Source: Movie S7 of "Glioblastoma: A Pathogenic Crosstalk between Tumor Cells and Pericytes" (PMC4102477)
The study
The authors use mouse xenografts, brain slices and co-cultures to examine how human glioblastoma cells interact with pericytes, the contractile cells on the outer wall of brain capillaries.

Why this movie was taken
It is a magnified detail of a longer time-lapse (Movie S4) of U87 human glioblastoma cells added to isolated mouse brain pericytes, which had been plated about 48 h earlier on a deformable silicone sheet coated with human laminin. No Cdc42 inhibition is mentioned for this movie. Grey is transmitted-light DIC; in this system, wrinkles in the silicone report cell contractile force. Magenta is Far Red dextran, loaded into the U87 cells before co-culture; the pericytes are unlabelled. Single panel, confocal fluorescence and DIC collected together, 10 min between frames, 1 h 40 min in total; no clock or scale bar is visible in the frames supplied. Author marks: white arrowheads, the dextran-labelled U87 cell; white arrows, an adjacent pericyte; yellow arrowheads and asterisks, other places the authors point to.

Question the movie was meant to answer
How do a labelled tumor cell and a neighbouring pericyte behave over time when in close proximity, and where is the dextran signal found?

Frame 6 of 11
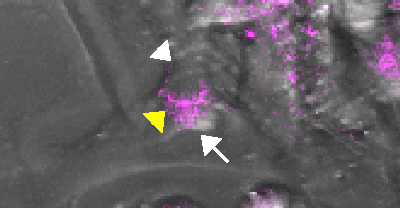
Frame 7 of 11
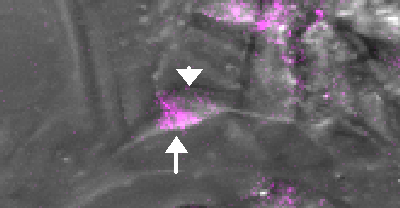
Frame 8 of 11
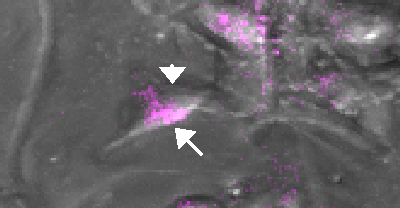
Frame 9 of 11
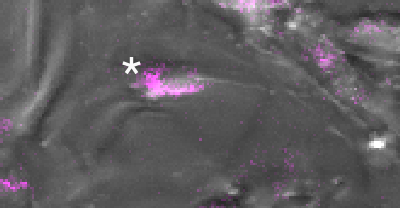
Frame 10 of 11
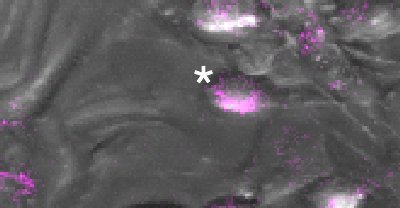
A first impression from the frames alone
Two distinguishable bodies resolve into one dextran-bearing outline without visible uniform mixing. An unlabelled bulge abuts label in frame 6, label overlies part of the spindle in frames 7-9, and one mostly labelled compact body remains in frames 10-11. The authors change from two marks to one asterisk. Label stays one-sided while the body is spread and looks fuller only as the body shortens. Fusion, transfer, engulfment, overlap, or departure of the pericyte all fit. Vesicle-held dextran would stay patchy even after fusion, so patchiness does not exclude it. No pericyte is seen to leave.

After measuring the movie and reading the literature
Published "cell merger" does not prove two cells
In the one clip published as a brain tumour cell merging with a pericyte, the dye-marked cell already had dye-free parts before the marked contact and its outline did not lastingly double, so the clip does not by itself show that two cells became one, nor does it rule that out.

Whether one or two cells are present cannot be settled here: no pericyte, membrane or nuclear marker exists for this clip, and no z-stack. Everything below concerns one event and one tracked cell.

What is seen is a dextran-loaded U87 cell beside a faint ridge that the authors mark as a pericyte, then a spindle only partly filled by label, then one compact labelled body. The first reader's finer claims fare less well. In frames 1-3 the ridge has no closed outline, so two bodies are not established. Label looks one-sided by eye, but its measured offset was small in all of frames 6-9, and label was not consistently fuller as the body shortened.

The clip is a fixed crop of Movie S4, matched in 11 of 11 frames, and Movie S6 is an earlier crop of the same recording. Going back in S4, the same body had an unlabelled part of more than a quarter of its outline in 5 of 6 frames before it rounded up. Spread area was 130 pixels before, 125 during and 115 after, while two touching cells gave 232-291 at 14 of 15 threshold pairs. Unlabelled outline around a labelled tumour cell is therefore not by itself a sign of merger.

Other measurements cut the other way. Afterwards the body was partly unlabelled in 13 of 13 frames, against 0 of 4 when round beforehand, and its compact area was 1.2-1.3 times larger, which fusion would also predict. Label was off-centre in 4 of 6 frames before and 12 of 13 after, but 0 of 6 during the event. A reference U87 spindle was one-sided in only 2 of 16 frames. The steps between frames 9 and 11 are unusually long. Incomplete rounding or fading could explain the first point; none was tested.

I put a single reshaping cell at 0.55, ahead of fusion at 0.18, overlap at 0.14 and transfer or engulfment at 0.13. That a labelled and a pale cell elsewhere in the field touched and parted shows overlap is a live option.

The authors report the event as a fusion-like merger in the text, Fig 3N and the movie legend, and their supplement leaves fusion and phagocytosis unresolved for xenograft hybrids. The finding is thus in the source paper. What remains new is a modest caution: this live example does not require a second cell. It does not bear on their fixed two-dye cultures. Label transfer to host phagocytes is a known pitfall, and Cre-loxP reporters could decide.

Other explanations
FUSION WITH A PERICYTE (authors' reading), about 0.18. Seen, for: label and ridge end in one travelling body; lower labelled fraction and 1.2-1.3 times larger compact area afterwards; fixed two-dye cultures show double-labelled cells. Against: no second outline beforehand, no rise in spread area. Patchy vesicular dextran does not exclude it. Untested: nuclei, membrane.

TRANSFER OR ENGULFMENT, about 0.13. For: pericytes take up beads and engulf tumour cells in S8 and Fig S9; the pale body of frame 5 is gone by frame 6. Against: no round labelled remnant as in S8; the body keeps changing shape to S4 f42. Untested: species of the final cell.

TWO OVERLAPPING CELLS, ONE LEAVING UNSEEN, about 0.14. For: 10 min sampling, large step at frames 9-10, and a labelled and a pale cell in the same field touched and then separated. Against: no departing cell seen; label at the old site falls to background.

DISPLAY OR FOCUS EFFECTS explain part of the brightness change (clipping), not the presence of unlabelled outline.

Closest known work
NEAREST: PMC4102477, the source paper (opened): same event, called fusion-like. Left as new: only the back-tracking into S4 and the area and label counts on this one cell.
PMC10177553 (opened): review repeating GBM-pericyte hybrids from this paper; no new test in passages read.
PMC2726631 (opened): 5-15% of host macrophages acquire dextran-coated label from implanted cells; same pitfall, other cells, in vivo.
PMC12033374 (opened): glioma-MSC hybrids, "fusion" used without fixing the mechanism; other partner.
PMC5124743 (opened): U87 contacts with zebrafish microglia without engulfment.
PMC5894245 (opened): Cre-loxP fusion reporter in breast cells; the kind of test missing here.
PMC4926360, PMC7377863, PMC6925905 (not opened; abstracts only): spontaneous tumour-stroma or glioma-MSC fusion.

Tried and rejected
My first draft called label off-centre in frames 6-9 confirmed and the shape the same as before contact; a recount of offsets (0 of 6 during, 4 of 6 before, 12 of 13 after) removed both. Early template match with few frames gave false hits, fixed in a check. Tracking caught fragments in S4 f3 and f25; not used, f25 set by hand. Label sum as a fusion test rejected for clipping. Reference cells gave mixed support; arrow overlays and neighbours affect some outlines (f9 of the spindle). Searches for entosis and dye-transfer artefacts gave no direct match.

